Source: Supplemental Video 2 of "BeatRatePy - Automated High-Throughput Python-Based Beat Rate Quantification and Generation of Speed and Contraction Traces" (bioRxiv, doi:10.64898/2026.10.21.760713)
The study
The authors build a Python pipeline that measures cardiac motion from transmitted-light recordings without dyes, and try it on human iPSC-derived cardiomyocytes and other heart recordings.

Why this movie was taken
It is a zoomed-in crop of a larger field of a hiPSC-cardiomyocyte monolayer in a 96-well plate, with no drug treatment described, kept at 37°C and 5% CO2 and imaged after the culture had started beating. Left: transmitted light (Zeiss Cell Discoverer 7, 5× objective, no fluorescent label). Centre: computed pixel variance, a rolling measure of how much each pixel's intensity changes over a short run of frames; brighter means more change. The pixel variance stack is padded with black frames equal to the frame offset, so a black centre panel at the start is processing, not biology. Right: merge, with pixel variance in magenta over the grey image. About 31 frames per second, shown in real time; clock in seconds, 0 to 19.70 s. Scale bar 100 µm.

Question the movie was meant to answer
Where and when does the monolayer move in this region, and what is the pattern of that movement over time?

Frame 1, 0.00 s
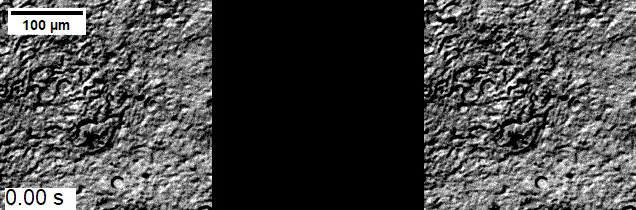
These human iPSC-derived cardiomyocytes form a sheet that should work as one electrically coupled muscle. In such cultures generally, a few cells depolarise spontaneously, and the action potential passes from neighbour to neighbour through gap junctions. In each cell, calcium entering through L-type channels releases more from the sarcoplasmic reticulum; calcium binds troponin, myosin pulls on actin, and the sarcomeres shorten. Pumping calcium back into the store and out of the cell then lets them relax. Because cells adhere to the plate and to each other, each twitch also tugs on its neighbours, so a moving spot need not be an actively contracting one.

With no dye or drug, the experiment reads only mechanical output: pixel variance should rise during both shortening and relengthening, and fall when the tissue is still, whether relaxed or briefly held contracted.

At this moment the sheet is confluent, with no obvious bare gaps. One region is coarsely ridged around a deeply creased patch, probably piled-up or folded cells, and grades into flatter, finer-textured tissue where a lone rounded body may be a dead or loosely attached cell. A single image cannot show contractile phase, and the variance map is still empty padding, so its blankness does not mean quiescence.

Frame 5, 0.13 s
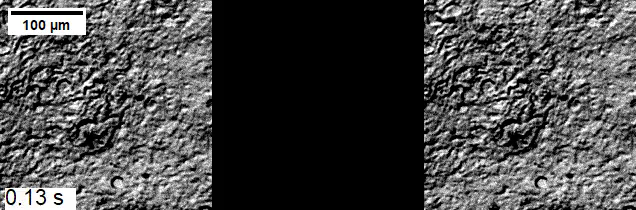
The sheet shows no detectable mechanical movement in its first 0.13 s, so it is probably between beats. The creased patch, the ridged tissue and the lone rounded body all hold their positions, and the small flickers in the fine furrows of the flatter tissue are no larger than image noise or compression would give.

In cardiomyocytes at rest generally, cytosolic calcium is low, few cross-bridges are attached, and pacemaker cells drift slowly toward threshold without any mechanical sign. A still sheet could also be one held briefly at peak shortening, because calcium can stay high for some tenths of a second under a long action potential. One short stretch of stillness cannot separate these states, and the variance map is still padding, so it cannot help yet.

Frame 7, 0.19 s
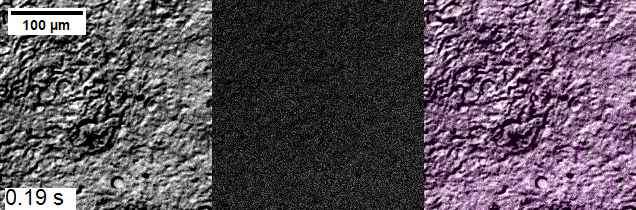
The sheet remains mechanically quiet, most likely in the pause between beats. The pixel variance map has its first real values, and they form a faint, even grain with no bright patch, edge or travelling front outlining moving cells. Contracting muscle should make creases and cell borders stand out, since small displacements there change intensity most. Instead, the crease network is, if anything, slightly darker than its surroundings, and the large crease and rounded body hold position.

The first map therefore agrees with the still tissue image at 0.13 s. It also sets the noise level against which later movement can be judged.

In resting cardiomyocytes generally, cytosolic calcium is low and troponin–tropomyosin limits myosin binding until the next action potential. A brief contracted plateau would also give low variance, so diastole remains an inference.

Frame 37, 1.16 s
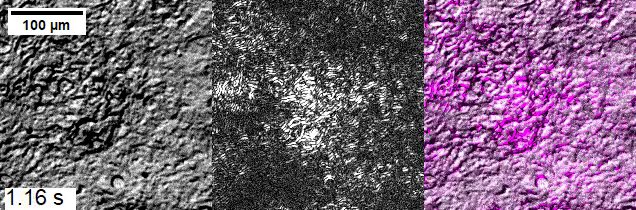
The sheet has started its first clear beat, most likely in early contraction. Pixel variance stays at its noise grain through 1.03 s, then by 1.16 s jumps along cell edges and creases, while the dark folds of the creased patch shift and lose definition. A quiet period of more than 0.8 s is too long for a likely contracted plateau, so the diastole inferred at 0.19 s is now better supported. Probably an action potential has triggered calcium release and sarcomere shortening.

Motion is uneven: strongest in and above the creased patch and in ridged tissue to one side, sparser in flatter tissue. Some textured cells beside the patch stay dim, so relief alone does not explain the pattern; firmer anchorage, balanced pulling or weaker contraction might. The rounded body's rim also brightens slightly, perhaps because it is carried passively.

No travelling front is resolved. In similar monolayers excitation typically crosses 300 µm within milliseconds, faster than one frame, so brightness does not identify the pacemaker.

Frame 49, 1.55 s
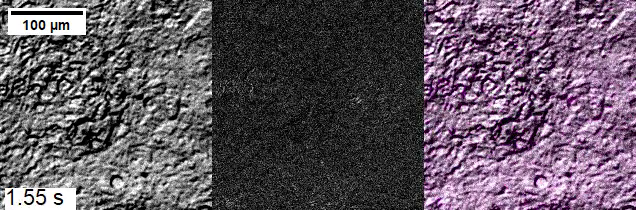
The sheet has finished shortening and is held in its contracted shape, not relaxed. Movement stays high through 1.23 s, retreats toward the creased patch by 1.29 s and is near the noise grain at 1.55 s, yet the patch's folds have not returned to where they lay before 1.03 s. The patch has been carried about 3.5 µm toward the ridged tissue, away from the rounded body. Stillness here therefore means balance: probably cross-bridge pull set against stretched adhesions while calcium is still high.

The sheet does not pull as one block. The ridged flank at first slides about 2.5 µm toward the patch, so the two converge and the tissue between them shortens by roughly 3%, while tissue between the patch and the rounded body lengthens by 2-3%. The patch may thus be carried as much as it contracts.

The late revival of a small spot in the flatter tissue, at 1.42-1.49 s, is a reversal. The spot was first drawn up with its neighbours, then slides partway back while the patch stays put, as does the flank. These cells may be releasing early or yielding to stronger neighbours. Calcium itself is not measured.

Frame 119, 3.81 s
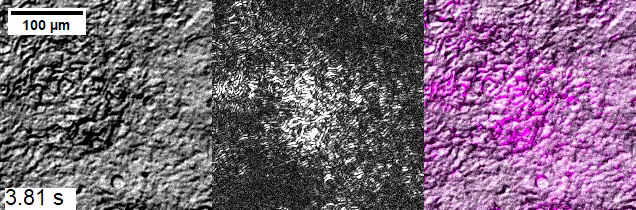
The sheet has released its first contraction, rested and begun a second beat. From its contracted hold at about 1.6-1.7 s, movement returns at 1.74 s, peaks near 1.94 s and dies to noise grain by about 2.26 s. Over that burst the patch's folds travel back to the positions they held before the first beat, so this movement is relengthening, not an extra beat. Each beat therefore produces two bursts of movement, one on shortening and one on release.

Release starts in the band above the creased patch and in the ridged flank, then reaches the patch and last the flatter tissue. A sustained calcium transient under a long action potential would hold tension, and falling calcium would let cross-bridges detach and adhesions recoil; neither is measured here.

The folds then keep their resting arrangement through 3.61 s. Movement flares again by 3.68 s and is strong at 3.81 s, with the patch again displaced toward the ridged tissue, so this is a new shortening. The two onsets lie about 2.6 s apart, or 23 beats per minute. The patch and ridged tissue dominate every burst, so structure and anchorage probably set local displacement in either phase.

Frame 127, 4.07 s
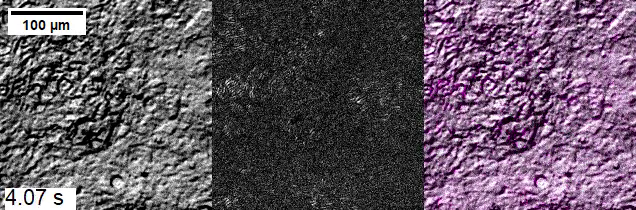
The sheet has stopped moving quickly and is now held near peak shortening, not yet relaxed: the patch's folds sit in the same displaced position as in the first beat. Movement is still strong in the creased patch at 3.88 s, shrinks onto its lower folds and the band above by 3.94 s and is nearly gone at 4.07 s. The flatter tissue stops first and the patch later, repeating the end of the 1.16 s movement. That repeat suggests lasting differences in thickness, anchorage or contractile strength rather than chance variation.

Two sites outlast the patch: the ridged flank, and a small spot in the flatter tissue that dims by 3.94 s and brightens slightly by 4.07 s. Both are already sliding partway back toward their resting positions while the patch stays displaced, as in the first beat. Their late movement is therefore a change of direction, not continued travel the same way. They may be releasing early, or being drawn out by neighbours that still pull.

Elsewhere, cross-bridge force may be balanced by stretched adhesions while calcium remains high. If so, a second burst should follow as calcium falls and the sheet relengthens.

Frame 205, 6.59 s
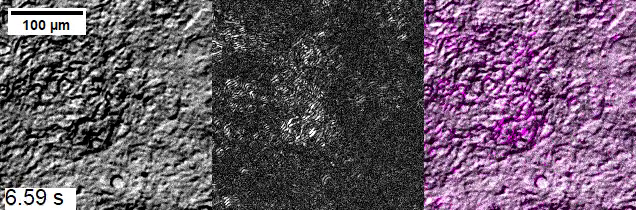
The sheet has relengthened, rested and begun a third beat, as the 4.07 s note predicted. Movement floods the creased patch and ridged tissue at 4.52 s, then stays at noise grain in every sampled moment from 4.91 to 6.20 s. Over that pause the patch keeps the same crisp, dark folds seen at 2.33-3.42 s, supporting this as the relaxed shape. A repeated two-burst cycle makes the 1.94 s movement much more likely relengthening than an extra beat.

At 6.59 s the folds again resemble the 4.07 s arrangement, and remaining movement is patchy and centred on the patch, so shortening is probably already ending. Matching this stage with about 1.3 and 3.9 s gives a cycle of roughly 2.6-2.7 s, or 22-23 beats per minute.

During the pause, pacemaker cells somewhere in the culture are probably drifting toward threshold; in hiPSC-cardiomyocytes, funny current and sodium–calcium exchange can contribute. Neither voltage nor calcium is measured here.

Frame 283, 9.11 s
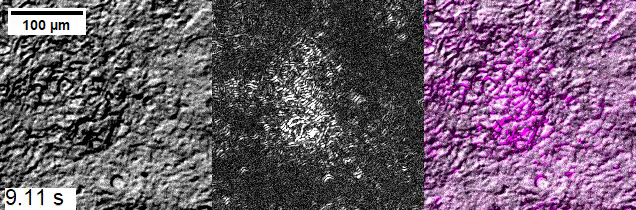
The sheet has finished its third beat, rested and begun a fourth. After a contracted hold around 6.85-6.91 s, release begins weakly at 6.98 s in the ridged flank and the band above the creased patch, while the patch's deepest folds are nearly still. The main relengthening burst follows at 7.11-7.17 s, when the patch moves strongly. By 7.36 s the band above is quiet and what remains lies in the flatter tissue beyond the patch and at the patch's lower core. By 7.43 s the patch has its relaxed folds again, with only a few specks moving near its lower edge. Release therefore passes from the ridged tissue through the patch and ends in the flatter cells and the patch's core.

No movement above noise appears from 7.49 s through 8.66 s. At 9.11 s it is strong through the patch, whose folds have lost their resting arrangement, so shortening is nearly complete. The latest onset comes about 2.6 s after the previous one, roughly 23 beats per minute, suggesting a stable pacemaker. The same tissue dominates again, supporting lasting structural or contractile differences. Variance alone cannot say whether the patch pulls hardest or is simply most displaced.

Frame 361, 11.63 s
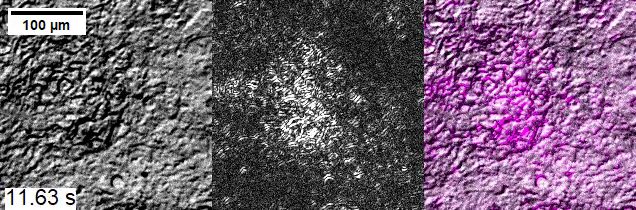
The sheet has finished its fourth beat, rested and begun a fifth. At 9.43-9.50 s the patch is still in its contracted arrangement and the sheet hardly moves. At 9.56 s weak movement appears across the ridged flank and above the patch, probably the first release of tension. The main relengthening burst runs from about 9.63 to 9.82 s and passes through the patch. By 9.95 s the patch has largely regained its resting folds, yet the ridged flank, a cluster in the flatter tissue and a spot at the patch's lower edge still move, repeating the order of the third beat. Uneven calcium removal could cause this, as could elastic recoil that makes some cells settle late. In other hiPSC-cardiomyocyte sheets, relaxation likewise begins in one region and spreads, which was attributed to regional calcium uptake or passive stretch [PMC7511828].

No movement above noise appears from 10.08 to 11.37 s. The next onset falls close to 11.40 s, about 2.53 s after the previous one and the shortest interval so far. At 11.63 s almost the same sites flare as at 9.11 s. The slightly broader, brighter movement probably reflects an earlier stage of the same contraction, not a stronger one.

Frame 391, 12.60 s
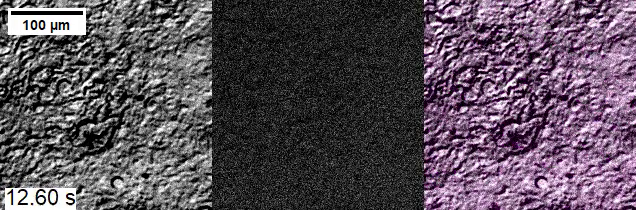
The sheet has completed its fifth beat, and this interval gives a clear view of the pause between shortening and relengthening. Movement fades by 11.76 s and nears noise grain at 11.95 s while the patch keeps its contracted folds. It resumes at 12.14 s, peaks at about 12.27 s, and is gone by 12.60 s, when the resting folds are back. The tissue is therefore mechanically still twice per beat, and the contracted hold is brief, under 0.4 s.

Release begins in the ridged tissue and above the patch, with only weak movement in the patch itself. The patch then moves strongly, and its lower core and scattered flatter tissue finish last, as in the two previous beats. The lag is short: the patch trails the band above it by about 0.05 s, and the flatter cells beyond trail by about 0.1 s. It probably reflects uneven calcium removal, cross-bridge detachment or elastic recoil; passive pulling between neighbours could contribute. Relengthening rivals shortening in brightness, but variance does not measure force.

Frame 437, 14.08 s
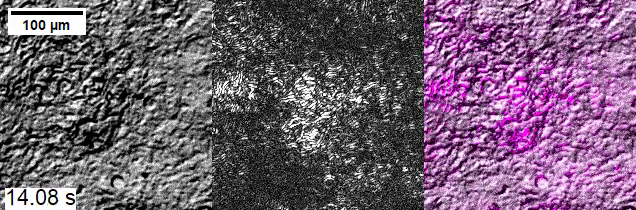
The sheet has rested for at least 1.2 s, roughly half its cycle, and begun a sixth beat. In every sampled moment from 12.60 to 13.82 s, the patch keeps its relaxed folds and movement stays at noise grain. The much briefer contracted hold at 11.95 s reinforces that this long pause is diastole, when the cells can restore calcium gradients before the next action potential.

By 14.08 s the patch's folds have lost their crisp resting outline, and movement has appeared in the patch, the ridged flank and scattered flatter cells. Shortening therefore began within the preceding 0.26 s. That joint start fits fast gap-junction spread of excitation, but the sampling cannot show which cells moved first, and some may only be pulled.

Bracketing the onsets of beats one and six gives a mean period of 2.53-2.61 s, or 23-24 beats per minute. The textured cells between flank and patch again move less, consistent with firmer anchorage or balanced pulling.

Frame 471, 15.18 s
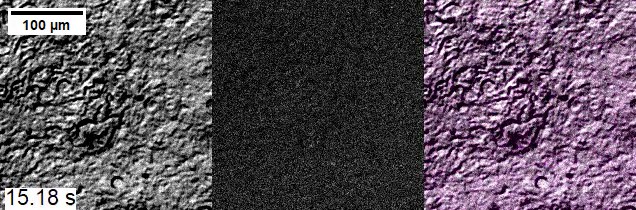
The sheet has finished its sixth beat, with the same shorten, hold, relengthen sequence as the fifth. Shortening winds down at 14.28 s and leaves only traces in the ridged flank and flatter tissue at 14.47 s. At 14.60 s the sheet is still with contracted folds, so cross-bridge pull is probably balanced by stretched adhesions while calcium remains high. Relengthening is strong at 14.86 s, about 2.6 s after its counterpart in beat five, and has ended by 15.18 s, when the patch's crisp resting folds return. The whole mechanical cycle takes roughly 0.9-1.4 s.

Flatter tissue beside the patch is mostly quiet at 14.28 s while the patch and flank still move, yet at 14.99 s it moves alongside the patch's core while the flank has largely settled. Some flatter cells thus seem to stop early in shortening but settle late in release. Fixed differences in optical relief alone would not produce that reversal; slower calcium removal, or stretching by neighbours, could.

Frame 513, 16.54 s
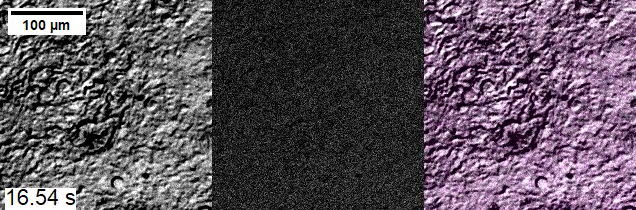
The sheet stays in diastole throughout this interval. The patch keeps its relaxed folds, the furrows and rounded body in the flatter tissue hold position, and pixel variance remains at noise grain in every sampled moment. A few specks barely above the grain at the patch's lower edge at 15.18 s are gone by 15.37 s, possibly the last settling of its core.

The pause lasts at least 1.36 s, a little over half the cycle. No small group of cells visibly twitches alone during it, as expected if coupled cells wait for a shared trigger, although mechanical stillness cannot reveal slow pacemaker depolarisation.

The seventh beat has not visibly begun by 16.54 s. Counting from the first onset, the mean period must therefore exceed about 2.56 s. If the rhythm is steady, that narrows my earlier estimate to roughly 2.56-2.61 s, about 23 beats per minute, and shortening should start within about 0.15 s.

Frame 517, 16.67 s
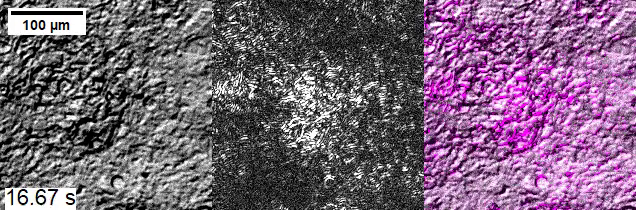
The sheet has begun its seventh beat on schedule, moving from diastole into rapid shortening within 0.13 s. At 16.60 s, pixel variance has risen in the flank, patch and scattered flatter cells, but the patch's folds still look almost resting, so the first displacements are small. By 16.67 s those folds have lost definition and movement floods the patch, as expected if cross-bridges are recruited progressively while calcium rises. The flank and the patch slide toward each other, so the tissue between them is being compressed.

The start is shared but its build-up is uneven. A tight cluster in the ridged flank is already about two-thirds of the way to its peak at 16.60 s, whereas the patch is less than half way and the band above it lags further. Excitation in similar monolayers crosses this distance in milliseconds, so this lag probably reflects local calcium handling, mechanical load or deformability rather than conduction. Textured cells below the flank move less than either; the rounded body's brightening rim is probably passive.

Six cycles now bracket the mean period at 2.56-2.60 s, about 23 beats per minute, strengthening the case for a steady pacemaker.

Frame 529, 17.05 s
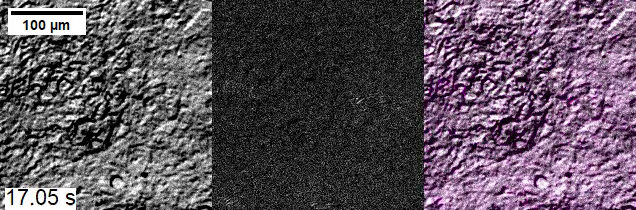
The sheet has completed the shortening phase of its seventh beat and is holding near peak contraction. Movement is greatest at 16.67-16.73 s, then drops steeply by 16.86 s and reaches almost noise grain by 17.05 s, while the patch keeps its contracted folds. The patch is already close to its full displacement, about 3.5 µm, by roughly 16.85 s. Its slowing is as expected if rising cross-bridge force meets growing resistance from stretched adhesions and neighbouring cells.

The slowdown is staggered. Flatter tissue beside the patch is largely quiet by 16.86 s while the patch still moves, but a small site there moves again at 16.93-16.99 s and lingers as the last trace. A cluster in the ridged flank also outlasts the patch, remaining visible at 16.99 s. Both are by then moving backward: the site has recovered more than half of its initial upward pull and the flank about half of its slide toward the patch, while the patch stays displaced. This happens in every beat so far. Early release of these cells could explain it, as could weaker cells yielding to neighbours that still pull.

If this beat follows the previous ones, relengthening should begin within a few tenths of a second.

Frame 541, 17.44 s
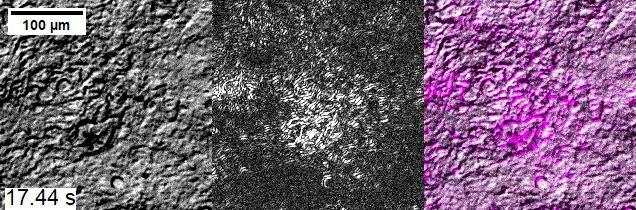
The sheet has held its contracted shape briefly and is now relengthening in its seventh beat, as predicted. The last trace in the flatter tissue is gone by 17.12 s, and the sheet stays near noise grain through 17.18 s with contracted folds. Weak movement then appears at 17.25 s. The whole sheet is thus still for less than 0.2 s, although the patch itself stays near full displacement for about 0.35 s.

Release is staggered. It starts in the ridged flank and the band above the patch, reaches the patch's folds clearly by 17.31 s and is most widespread at 17.38-17.44 s. By 17.44 s the band above is past its peak while the patch's core and adjoining flatter tissue move strongly. This supports the order seen in earlier beats.

The patch trails the band, about 100 µm away, by roughly 0.05 s, and flatter cells about 150 µm away trail by 0.1 s. That is 1-2 mm/s, far slower than excitation in similar monolayers, typically centimetres per second. It is therefore probably not electrical conduction but local differences in calcium removal, cross-bridge detachment or elastic recoil. The flank and the small site in flatter tissue also swing past their resting positions, as if pulled by neighbours that are still shortened.

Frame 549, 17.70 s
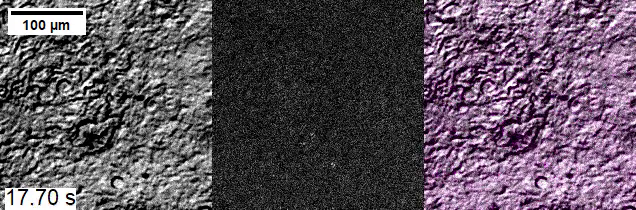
The sheet has finished relengthening and returned to diastole, closing its seventh beat. By 17.57 s the patch's resting folds are largely back and movement there has shrunk to its lower core, with faint traces in the flank. By 17.70 s pixel variance is at noise grain almost everywhere. Relengthening, first seen at 17.25 s, thus took roughly 0.35-0.45 s, and the whole mechanical cycle about 1.1 s, or just over 40% of the period.

The last broad movement lies outside the patch: flatter cells beyond it, and some tissue below the flank, are at least as active at 17.57 s as at 17.44 s. Slower calcium removal could delay them, or they may be drawn back passively as tension equalises across the sheet. A few specks persist at the patch's lower edge and in nearby flatter tissue, much as at 15.18 s, supporting a reproducible late elastic settling. At this steady rhythm, the next beat should start near 19.15 s.

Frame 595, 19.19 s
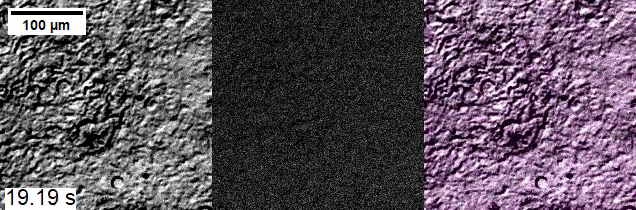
The sheet stays in diastole for the whole interval, and the eighth beat has not visibly begun. The last specks at the patch's lower edge are gone by 17.96 s, so the late settling is brief. From then on, pixel variance holds at noise grain in every sampled moment, while the patch's resting folds, the flank's ridges and the rounded body keep their positions. No cell group twitches alone during this pause of roughly 1.5 s.

My predicted start near 19.15 s was slightly early. This cycle has already lasted at least 2.59 s, at the upper end of the earlier mean of 2.56-2.60 s. That could be small beat-to-beat variation in how long pacemaker cells take to reach threshold, or an onset still too small for the rolling variance to register. It does not show the rhythm slowing. If the pacemaker is steady, shortening should appear almost immediately.

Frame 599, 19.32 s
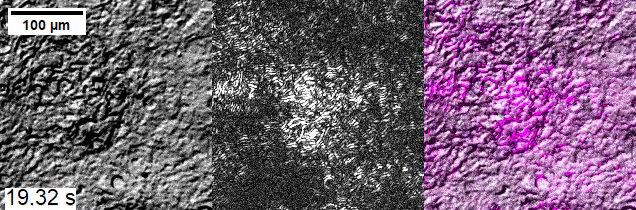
The sheet has begun its eighth beat, passing from diastole into rapid shortening soon after 19.19 s. Movement appears by 19.25 s in the ridged flank, the patch and scattered flatter cells, while the patch's folds still look almost resting. By 19.32 s those folds are blurring, and strong movement fills the patch and spreads through the flatter tissue beyond it. As in the seventh beat, the flank's compact cluster is prominent from the start and gains less than the patch, so this uneven build-up is reproducible. Shared excitation with local differences in calcium release, load or deformability would explain it.

Textured cells below the flank remain mostly dim again, consistent with firmer anchorage or balanced pulling.

My 19.15 s prediction was early by only 0.1 s at most. Seven cycles bracket the mean period at 2.58-2.60 s, about 23 beats per minute. The latest cycle, 2.59-2.71 s, could match that mean or be slightly longer, so it gives no evidence of sustained slowing.

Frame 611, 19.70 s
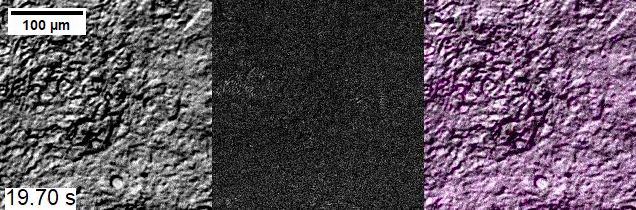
The sheet has completed the shortening of its eighth beat and is entering the brief contracted hold as the movie ends. Movement is greatest at 19.32-19.38 s, retreats onto the patch and the band above it by 19.44 s and is almost at noise grain by 19.70 s, while the patch keeps its contracted folds. Most of the shortening was done within about 0.3 s and the last movement faded by 0.4-0.5 s, as in the seventh beat. It probably ended as cross-bridge pull came into balance with stretched adhesions while calcium was still high.

The staggered stop also repeats. Most flatter tissue is quiet by 19.51 s, and the patch's lower folds fade between 19.51 and 19.64 s. The small site in the flatter tissue dims, then revives at 19.57-19.64 s, and the flank's cluster leaves the last faint trace. As before, the site and the flank are sliding partway back toward rest while the patch stays displaced, so this late movement is a reversal rather than further travel in the first direction. Its recurrence in all eight beats points to lasting local differences in load, anchorage or calcium handling, which displacement alone cannot separate. This beat's relengthening is not recorded.

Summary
The hiPSC-cardiomyocytes behave as one coupled muscle sheet. In such cells generally, an action potential spreads through gap junctions, calcium release drives sarcomere shortening, and calcium removal permits relaxation; only the mechanical result is visible here.

The sheet starts at rest, then begins eight beats, the first between 1.03 and 1.10 s and the eighth between 19.19 and 19.25 s. The mean period is 2.59 s, or 23 beats per minute, with single intervals of about 2.53-2.65 s. Each contraction lasts about 0.77 s near its half-height, varying by only about 0.01 s over seven complete beats. In the seventh beat, the cells shorten from about 16.60 s, hold near peak contraction around 17.05-17.18 s, relengthen from 17.25 s and are almost still by 17.70 s. A diastole of about 1.5 s follows. Pixel variance therefore flares twice per beat. The patch's contracted folds (1.55, 17.05 s) differ from its resting folds (0.00, 12.60 s). The movie ends with the eighth beat in its hold.

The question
The movie answers this clearly for timing and mostly for place. The sheet moves in paired bursts, shortening then relengthening, separated by a brief hold and followed by a long rest. Movement is strongest in the creased patch and ridged flank, patchier in flatter tissue, and weaker in textured cells below the flank (3.81 s). The quiet map at 12.60 s shows diastole; the nearly quiet maps at 17.05 and 19.70 s, with contracted folds, show the end of shortening.

Variance has no direction, but the tissue image does. The patch is drawn about 3.5 µm toward the ridged tissue while the flank first slides about 2.5 µm toward the patch. Tissue between them shortens by roughly 3%; tissue between the patch and the rounded body stretches by 2-3%. The brightest region is thus largely carried, and need not be the strongest contractor. Force, pacemaker and conduction path remain unknown.

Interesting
1. *Staggered release.* In every complete beat the ridged flank and the band above the patch relengthen first; the patch follows by about 0.05 s and the flatter cells beyond by about 0.1 s. This could reflect uneven calcium removal, elastic recoil or passive stretch, as proposed for other hiPSC-cardiomyocyte sheets [PMC7511828]. I am sure of the order, unsure of the cause. Simultaneous calcium and displacement imaging, with partial SERCA inhibition, would test it.

2. *Sites that turn back early.* A small site in flatter tissue dims, then revives late in shortening (visible at 4.07 and 17.05 s). It and the ridged flank are then sliding back while the patch is still held, and both swing past their resting positions during release. I am confident of the reversal, which recurs in all eight beats, and of the overshoot in the seven complete ones. Early release or being stretched by neighbours could cause it; sarcomere labelling would separate these.

3. *Textured cells that move less.* Cells below the flank and between flank and patch shift only about 1 µm, a third of the patch's travel, despite visible relief. Those between lie where flank and patch converge, which favours balanced pulling; firm anchorage, weak contraction or non-cardiomyocytes remain possible. Traction-force microscopy followed by troponin and vinculin staining could distinguish these.

